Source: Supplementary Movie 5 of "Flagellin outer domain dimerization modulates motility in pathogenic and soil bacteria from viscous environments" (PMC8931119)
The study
The authors solve cryo-EM structures of flagellar filaments from several bacteria whose flagellins carry unusual outer domains, and use live imaging, mutants and swimming assays to ask what those outer domains do in motility.

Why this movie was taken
It is one of a set of fluorescence movies of rotating filaments from different strains (Achromobacter, wild-type EHEC, and an EHEC flagellin mutant called FF). This one is wild-type enterohaemorrhagic E. coli O157:H7 with the native H7 flagellin. Live bacteria were stained with Alexa Fluor 546 NHS ester, a dye that attaches to proteins, to make the flagellar filaments visible; it is not a reporter of activity. Single greyscale panel, laser scanning confocal, 40x water objective, cells diluted in LB. Frames are 210 ms apart; 60 frames, about 12 s. No clock or scale bar is visible in the frames seen; the original recordings were about 0.33 µm per pixel, but whether this crop keeps that scale is not stated.

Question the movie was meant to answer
What helical shapes do rotating wild-type filaments take, and does a filament's shape stay the same or change over time?

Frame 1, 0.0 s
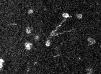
Each E. coli cell drives several flagella, and each flagellum is a rotary motor in the envelope, a flexible hook and a long, passive filament built from thousands of H7 flagellin subunits. Known work shows that ion flow powers the motor and that flagellin packs into 11 protofilaments, which can switch between two conformations; the mix sets the helix's pitch, diameter and handedness. In related E. coli, counter-clockwise rotation favours the left-handed "normal" helix, while reversal can twist filaments into right-handed semicoiled or curly forms. H7's outer domains project from this core, so the movie asks whether they let a turning filament change shape or help hold it in one.

The dye couples to exposed amines, so cell bodies shine as compact blobs alongside the thin filaments. Two long filaments, or thin bundles, converge on a dim, cell-sized tangle: one zigzags toward a bright upper cell, as a helix seen side-on would, and the other runs out as a fainter, shallower wave. Both extend for two to three body lengths. The tangle is probably the body that owns them, dim because it lies slightly out of focus, so I call it the lower cell. A brighter, compact third body lies beyond it across a gap, with no filament clearly joined to it. The upper cell has a short projection of its own. Shorter pieces lie nearby, perhaps shed or partly out of focus. A single frame cannot show rotation or handedness, and motors typically complete many turns within 210 ms.

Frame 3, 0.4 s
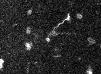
The lower cell is swinging both filaments the same way about their common base. Over 0.4 s the long filament turns by about 10° and the side filament by about 15°, while the dim body at the fork moves much less than its own width. A turning filament exerts an opposing torque on its cell body, which could drive this turn, but drag from crowded neighbours could too.

The upper cell shifts by about half a body length along with the long filament's tip, while its short projection swings through roughly a quarter turn. The long filament goes from a faint zigzag that stops short of that cell to a bright, continuous wave running into it, so contact or even attachment there is possible; but the projection is probably the upper cell's own flagellum. The bright third body edges toward the lower cell without drawing either filament with it, as a separate cell would.

The side filament shows clear waves at 0.2 s, then blurs, probably by moving quickly or leaving focus. Both filaments stay wavy. Line-by-line scanning can distort a spinning helix, so the smoother waveform is not yet evidence of a polymorphic switch.

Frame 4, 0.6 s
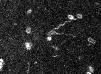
The long filament keeps its helical form as it swings on by about 5° with the side filament, and the upper cell is carried along beside its far end, so contact or drag probably links them. The upper cell's body now shows as an oval with a bright rim, as expected for an optical section through a surface-labelled cell. The filament passes along its underside, and a short segment points toward the neighbouring cell instead of standing up from the body. That is probably the upper cell's own projection after a further swing, although a free filament tip seen past the cell remains possible.

The tangle opens into nearly parallel strands, as the two edges of an elongated cell body would look, and the side filament is again traceable from there as a shallow wave. Both filaments therefore probably belong to this dim lower cell, perhaps as a bundle that splays partway along. The brighter third body lies close to it but is still distinct.

The zigzag is back, so the smoother wave at 0.4 s was probably a matter of rotation phase or scanning. No lasting switch in helical shape is evident, and rotation direction remains unresolved.

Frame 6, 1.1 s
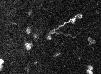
The long filament keeps its waveform through a brief loss of visibility, which supports a stable helix over a lasting polymorphic switch. At 0.8 s both filaments break into patches or blur while the upper cell and the bright third body sharpen; by 1.1 s the filaments are traceable again and the third body is dimmer. The cells and filaments are probably shifting relative to the focal plane, with rapid rotation perhaps adding to the blur.

The lower cell's dim body stays nearly in place while both filaments swing on by roughly 5°, as a slow turn of their common base would do. The upper cell slips from one side of the long filament's line to the other. This makes attachment to it less likely: a neighbour carried along by the filament, or simply drifting past it, fits better. Beyond that cell a short strand reaches toward the next neighbour, probably still the upper cell's own projection.

The side filament again shows a coarser, shallower wave, now with an upturned end. Bending or a different viewing angle could explain that without a change in flagellin packing.

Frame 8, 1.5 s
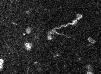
The lower cell swings the long filament by about 12° and the side filament by about 5° the same way, and the long filament keeps its helix, which again favours a stable packing of flagellin over a polymorphic switch. Its waves flatten at 1.3 s and return as a clear zigzag at 1.5 s with roughly the same crest spacing, so rotation phase and slow scanning probably explain the smoother moment.

The filament seems to steepen beyond its far end, but that stretch is probably the upper cell and its own short strand, which points toward the next neighbour. The upper cell has followed the swing by only about half as much, so the filament now runs almost straight into it. Contact or entanglement would allow that; attachment is not excluded.

At the other end, faint strands now reach from the lower cell's dim body to the bright third body, so the two overlap or touch, and ownership near the base is harder to read. The side filament looks straighter and shorter, with only fine waves; its far part has probably left focus. The upturned end seen at 1.1 s is gone, so it was no lasting form.

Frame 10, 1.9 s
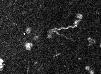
The long filament swings on with its base while its flagellin lattice keeps the same helix. From 1.5 to 1.9 s it turns by about 7° about the lower cell, yet the crests keep roughly the same spacing. The side filament, again traceable further out as a faint shallow wave, swings the same way by a little less. A shared swing points to a common moving base, probably the lower cell turning slightly, more than to separate shape changes.

The upper cell lags, moving by only a fraction of its width, so where the filament's far end meets it the line looks like a sharp corner. The bright knot at that corner is probably the upper cell's body, and the short strand beyond it, pointing to the next neighbour, its own flagellum. The corner is therefore more likely contact or overlap of two cells' filaments than a bend in one. It could in principle mark a boundary between two polymorphic forms, as known in other flagella, but nothing beyond it can be shown to be the same filament.

The bright third body dims by 1.9 s, probably by leaving focus, while the lower cell keeps its brightness. Rotation itself remains unresolved.

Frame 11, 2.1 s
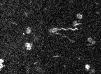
The long filament now looks free at its far end: it sweeps on by about 12° and leaves the slower upper cell behind, still with the same waves. The corner is gone. The filament runs nearly straight to an end just below that cell, with about the same visible length and crest spacing as at 1.9 s, while the short strand stays with the upper cell across a clear gap. The corner was therefore probably two filaments overlapping or briefly touching, rather than attachment or a boundary between polymorphic forms, though breakage at the corner cannot be excluded.

At the base, the bright third body has faded out and the dim lower cell stands alone as an oval, bright-rimmed body in line with the filament. It sits where the tangle was and is about as bright, so the tangle was this cell body all along and both filaments probably belong to it. The third body was most likely a passing cell that left focus.

The side filament turns by only about half as much as the long one, and its far end barely moves while its shallow wave persists, so the two filaments are not swinging as one rigid unit.

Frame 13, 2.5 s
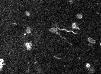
The lower cell is probably turning slightly and swinging both filaments with it, while their flagellin lattices hold their shape. The long and side filaments tilt the same way by a similar, modest angle, with little movement at the cell. This favours the common moving base proposed at 1.9 s over the separate motion I read at 2.1 s. They leave opposite sides of the same end of the cell, as in a splayed set of flagella. A nearby detached piece also tilts this way, so fluid motion may contribute.

The long filament's tip briefly hooks up toward the upper cell's short strand at 2.3 s, then lies clear of it. Its length is roughly unchanged, so earlier contacts were transient or mere overlap, and breakage looks less likely. The strand swings while staying at the upper cell, so it is probably that cell's own flagellum.

The long filament's crest spacing is preserved, again with no sign of a polymorphic switch; the fading side filament is too faint to judge.

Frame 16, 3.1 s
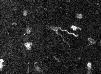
The long filament turns, tilts and stays locked in one helix, as expected if its flagellin subunits keep the same packing. Its tilt hardly changes until 2.9 s, then steepens in one step of about 12° by 3.1 s, yet about three waves persist at nearly constant spacing. The side filament steepens more gradually, so the shared base explains only part of this motion; independent hook flexing or drag probably adds to it. Its waves are now clear enough to resemble the long filament's, but too faint to measure reliably.

The tip's upturn at 2.7 and 2.9 s is about half a wave long, so the hook I linked to the upper cell's strand at 2.3 s was more likely the last part of the helix seen at a certain rotation phase.

The strand stays joined to the upper cell while both reorient, strengthening the case that it is that cell's own flagellum. The lower cell dims as its filament bases appear as a fork, probably by tilting out of focus. A ringed body beside it at 2.7 s may be a passing cell.

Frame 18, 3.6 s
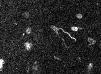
The lower cell now turns and carries both filaments with it, strengthening the moving-base explanation. Their tilt barely changes until 3.4 s. By 3.6 s the cell body lies more diagonally, and the long filament has steepened by a little over 10°, the side filament by somewhat less. The nearby detached piece tilts the opposite way, so a shared flow, which I allowed at 2.5 s, is unlikely here. Unbalanced torque from several flagella could turn a partly stuck cell this way, but the unequal angles still call for some independent flexing at the hooks or drag.

The long filament's tip has gone from upturned to sharply downturned, as expected if a fixed helix is seen at another rotation phase. Its waves also look smoother and somewhat longer than at 3.1 s. Bending or slow scanning of a turning helix could produce this, so one frame does not establish a polymorphic switch. The side filament and the upper cell's strand both fade at 3.4 s and return, probably after leaving focus rather than detaching.

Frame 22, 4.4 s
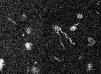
The long filament now swings in a jump that the side filament follows only afterwards, while its flagellin lattice keeps one helix. Its tilt barely changes until 4.0 s, steepens by about 15° at 4.2 s, then relaxes slightly by 4.4 s. The side filament turns by only about 5° during the abrupt step and by about 10° in the next, so whole-cell turning, which I favoured at 3.6 s, cannot alone explain the timing; a flexing hook with drag on top of a slowly turning cell probably can. A gap at the base at 4.2 s closes by 4.4 s as the cell body shifts and looks rounder, so the base probably left focus rather than detached.

The zigzag returns by 3.8 s with roughly the earlier crest spacing, so the smoother waves at 3.6 s were no lasting polymorphic switch. The tip alternates between upturned and downturned, consistent with sampling different rotation phases.

The upper cell's strand reappears at 4.0 s and swings upward as that cell reorients, supporting attachment. The detached piece rocks without an obvious motor, showing that thermal or fluid motion also contributes.

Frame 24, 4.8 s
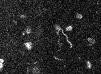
The two filaments swing the same way but in sequence, so flexible hooks or drag are probably acting alongside a common turn of the cell. The long filament steepens by roughly 12° by 4.6 s and then holds, whereas the side filament barely turns at first and follows by 4.8 s, by which time the angle between them has reopened. The detached piece hardly turns, arguing against one shared flow. As the lower cell dims, an arch at its end links the two filament bases, suggesting neighbouring origins, though overlap could look the same.

The long filament keeps its length and waves, and its tip turns inward, as another rotation phase would show. The waves look slightly longer at 4.8 s, but earlier smoothing reversed, so this is no clear polymorphic switch. The side filament breaks into faint spots and cannot be judged.

The upper cell moves toward the long filament's base, and its strand fades, probably by leaving focus.

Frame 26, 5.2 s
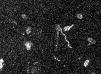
The long filament keeps one helix while turning: its waves smooth out at 5.0 s, then return as a crisp zigzag by 5.2 s with roughly the earlier spacing, in a filament of similar length and tilt. The tip flips from inward to outward. This again fits a fixed flagellin lattice caught at different rotation phases, perhaps altered by line scanning, and suggests the slightly longer waves I noted at 4.8 s were not a lasting polymorphic switch.

The side filament swings a little over 10° away from the long one and is traceable again, though too faint to measure for shape. The splayed set therefore flexes more at its bases than it moves as a unit.

The upper cell's strand reappears at 5.0 s and by 5.2 s has swung down nearly into line with the body, still joined to it. That supports loss of focus rather than detachment, and ownership by that cell. Another cell, with no filament visible, also pivots by several tens of degrees, so counter-torque from unseen flagella or fluid and thermal motion may be reorienting bodies here.

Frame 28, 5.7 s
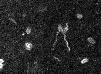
The lower cell and its splayed filaments now move more as one unit, which qualifies my 5.2 s reading of flexing mainly at the bases. Both filaments swing the same way by roughly 10 to 20°, so the angle between them is nearly kept. The long one does most of its swing by 5.5 s and then holds. As the two cell bodies come into apparent contact, the long filament's base shifts with the lower cell toward the seam between them. This fits a common base, but the crowding hides the attachment, so ownership is less certain.

The upper cell's strand swings the opposite way and ends nearly upright with a small kink, as a short helical flagellum might show. Contact or counter-torque could be turning that cell.

The long filament's tip curls into a hook at 5.5 s and straightens by 5.7 s. Its waves become shallower, but their spacing does not clearly change. Rotation phase, tilt or slow scanning explains this more simply than a polymorphic switch, though a brief change confined to the tip cannot be excluded.

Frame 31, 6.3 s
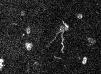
The long filament keeps one helix while the splayed set swings in sequence rather than as a unit, which weakens my 5.7 s reading. It turns by about 15 to 20°, mostly by 6.1 s. The side filament barely turns at first, then swings the same way by roughly 20°, so the angle between them first narrows and then widens. The detached piece rotates the opposite way, so neither a shared flow nor a rigidly turning cell explains this. Flexible hooks, local drag or filament interactions probably do.

By 6.3 s the two filaments meet in a fork beneath the touching cells, supporting a common or neighbouring origin, though overlap and crowding hide the attachments. The upper cell's strand leans across its neighbour, mainly after 6.1 s, still joined to its own body as that cell reorients.

The long filament's tip hooks outward at 5.9 s, then the zigzag returns with similar crest spacing. The hook and straighter stretch were therefore probably rotation phase or scanning rather than a lasting polymorphic switch.

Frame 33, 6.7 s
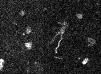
The splayed set closes as the long filament swings toward the side filament while keeping its length, so its base or hook probably flexes without a lasting change in the helix. It turns by roughly 20°, more than half of that by 6.5 s. The side filament barely changes its tilt, so the angle between them narrows to about half. Such unequal swings again rule out a rigidly turning cell as the sole cause. The two bases now emerge separately on either side of the lower cell's end, so the single fork at 6.3 s was probably partly overlap, and neighbouring origins fit better than one shared base.

The long filament's waves become shallow at 6.5 s and still look smooth at 6.7 s, with crest spacing little changed. Similar smoothing has reversed before, so rotation phase, scanning or bending still explains it more simply than a polymorphic switch.

The upper cell's strand swings by about 45° by 6.5 s, still joined to its body, as that cell shifts and then fades, probably by leaving focus. A separate bright cell also pivots mostly by 6.5 s, without a visible flagellum to explain it.

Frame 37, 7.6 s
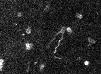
The long filament again keeps its helix: the smoother waves of 6.7 s give way to a crisp zigzag by 7.6 s, with similar overall length and roughly the earlier crest spacing. That look was therefore no lasting polymorphic switch. Its base stretch dims at 7.3 s and returns, probably by leaving focus. The filament first swings back by a few degrees, then forward, ending about 5° closer to the side filament, which hardly turns but is traceable further out.

A bright-rimmed body, probably the upper cell, appears beside the lower cell from 7.1 s, without a visible strand. The faint lower cell stays at the fork where both filaments meet, which strengthens its ownership of them.

The detached piece rocks and looks hooked at 6.9 s, then wavy, then gently curved. A fragment with no visible cell can thus change its projected shape, so tip hooks need not signal altered flagellin packing. A separate bright cell goes from elongated to round by 7.1 s, as a rod tipping end-on would.

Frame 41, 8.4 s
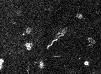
The splayed set nearly closes as the long filament swings about 20° toward the side filament while keeping one helix. The swing starts after 7.8 s, slows toward 8.4 s, and leaves its tip about where the side filament's end had been. Length and crest spacing stay roughly the same, so flexing near the hook or a change in drag explains this better than a polymorphic switch. The detached piece rotates the opposite way and straightens, which again argues against a shared flow.

The side filament turns little but fades from 8.0 s until only a stub near its base shows. It has probably left focus; flagella of peritrichous E. coli are known to bundle, but the remaining stub stays separate, so joining is not shown.

The probable upper cell disappears by 8.0 s, yet the long filament and the side filament's base remain at the end of the lower cell, further strengthening its ownership. That cell now looks elongated roughly along the filament axis, and an arch links the two bases, consistent with neighbouring origins or overlap.

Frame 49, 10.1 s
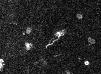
The long filament keeps returning to one helix while its base stays with the lower cell, again as expected if the H7 flagellin packing is fixed. Its tilt barely changes until 9.9 s, then flattens by roughly 5 to 10°. The tip curls outward at 9.0 and 9.2 s while the waves smooth, turns down at 9.4 s, and a crisp zigzag is back by 10.1 s with roughly the earlier spacing, so rotation phase or scanning remains simpler than a polymorphic switch.

Between 9.4 and 9.9 s the elongated lower cell gives way to a brighter, broader mass. The lower cell may have tilted into focus, or the upper cell may have returned over it; this hides the filament's base, so its shorter visible length need not mean breakage. A faint strand appears nearly parallel to the long filament by 10.1 s, probably the side filament refocusing, still separate rather than bundled.

Another cell shows a curved strand joined to it at 9.0 s, probably its own flagellum, before both fade out of focus.

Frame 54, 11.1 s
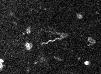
A bright second body, probably the upper cell, leaves, exposing the lower cell with two separate, splayed filaments. The bright mass is plainly a second body by 10.3 s. It clears the faint lower cell by 10.5 s and fades by 10.7 s, so at 9.9 s a passing cell had moved over the lower cell rather than the lower cell tilting into focus; having been lost from view for more than a second, it cannot be identified with certainty. The long filament regains its fuller length as its base is uncovered, so breakage there looks unlikely.

A second strand is clear from the lower cell by 10.7 to 10.9 s. It is probably the side filament, now standing roughly 30° from the long one, so the splay that had nearly closed has reopened, again without a lasting bundle. After 10.9 s both filaments swing about 10° the same way, nearly keeping their angle, as expected if the lower cell turns. The detached piece had already swung the same way by 10.5 s, so this timing does not suggest one shared flow.

The long filament's waves soften at 10.7 s, and a crisp zigzag with similar spacing is back by 11.1 s, again favouring a fixed H7 helix. The fainter strand cannot be measured.

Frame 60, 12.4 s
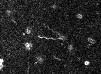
The lower cell probably turns and carries its two splayed filaments with it, while the H7 lattice of the long filament holds one helix to the end of the movie. The long filament's tilt changes little until 11.8 s, then swings by nearly 20° by 12.4 s. The side filament swings the same way by about half as much, so their angle narrows only slightly. The detached piece rocks and returns, arguing against one shared flow. Another body, perhaps the upper cell returning, appears beside the lower cell just before the swing and then moves away; its disturbance could contribute.

The zigzag is crisp at 12.2 s with roughly the earlier spacing, then softens, and the side filament now shows a faint, shallow wave. Over 12 s, no lasting polymorphic switch is evident in the long filament. Brief switches, rotation direction and handedness remain unresolved, and this movie alone cannot show that the outer domains confer this stability.

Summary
Each flagellum is an envelope motor, a flexible hook and a passive filament of H7 flagellin, whose packing sets the helix. One dim E. coli at the fork (the lower cell) most likely owned a bright, zigzag long filament (or thin bundle) and a fainter, shallower side filament. Early ownership was hard to read (0.0 to 1.9 s), because a bright third body lay beside that cell and the upper cell, with its own short strand, overlapped the long filament's tip; by 2.1 s the third body had faded and the tip looked free. Both filaments then turned in one sense throughout, by roughly 230° in 12.4 s (about 19° per second on average), while their cell moved along an arc. Step by step they swung unequally, as flexible hooks and drag would allow (4.2, 4.6, 6.3 s), or together, as a turning cell would carry them (5.7, 11.1 s), so the splay nearly closed at 8.0 s and reopened by 10.9 s. Waves smoothed at times (5.0, 6.5, 10.7 s), and the zigzag returned each time. Spinning itself was never resolved.

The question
This movie answers it partly. The long wild-type filament takes one regular wavy shape, best read as a single helix, with no lasting switch in about 12 s. Its crests stay about one third of its visible length apart, nearly the same whichever way the filament points, so scanning distorts the spacing little. If the crop keeps 0.33 µm per pixel, the spacing is about 2.4 µm (mostly 2.2 to 2.7 µm). That fits a long-pitch form better than a curly one: normal filaments of E. coli K-12 strains measure 2.5 to 3.0 µm and curly ones 1.3 µm (PMC7522084). Later work credits outer-domain contacts with stabilizing an intermediate waveform (PMC12445082), and this movie cannot separate intermediate from normal. Longer waves at 3.6 s and hooked tips at 5.5 and 9.0 s reversed; rotation phase, tilt or slow scanning probably explains them, but brief switches remain possible. The side filament is too faint to judge. Handedness and rotation direction are unresolved. One clear filament cannot represent the strain: the authors label normal, intermediate and semicoiled filaments in another wild-type movie.

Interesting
The two filaments and their cell turn slowly in one overall sense (0.0, 4.4, 6.7, 12.4 s). The net turn is far larger than the frame-to-frame jitter would add up to by chance, and neither the detached piece nor the fixed neighbours turn with it, so rotational diffusion or a shared flow is unlikely. Sustained motor torque near glass could drive this. Confidence in the turning is high, in the cause low to moderate. Tracking many cells, with and without a motor-stopping ionophore, would test it.

The two filaments never visibly form a lasting bundle, although peritrichous E. coli are known to bundle; the side filament was mostly out of view from 8.2 to 10.1 s. Stalled or slow motors, opposed rotation, surface contact or dye could keep them apart. Confidence in the splay is moderate, in any cause low. High-speed imaging of free and attached cells at several dye doses would test this.

Most stained cells show no clear filament. Flagellin expression may vary between cells, or filaments may have sheared off or left focus. Confidence is low from one focal plane. Z-stacks of gently handled cells carrying a flagellin-promoter reporter would separate these.

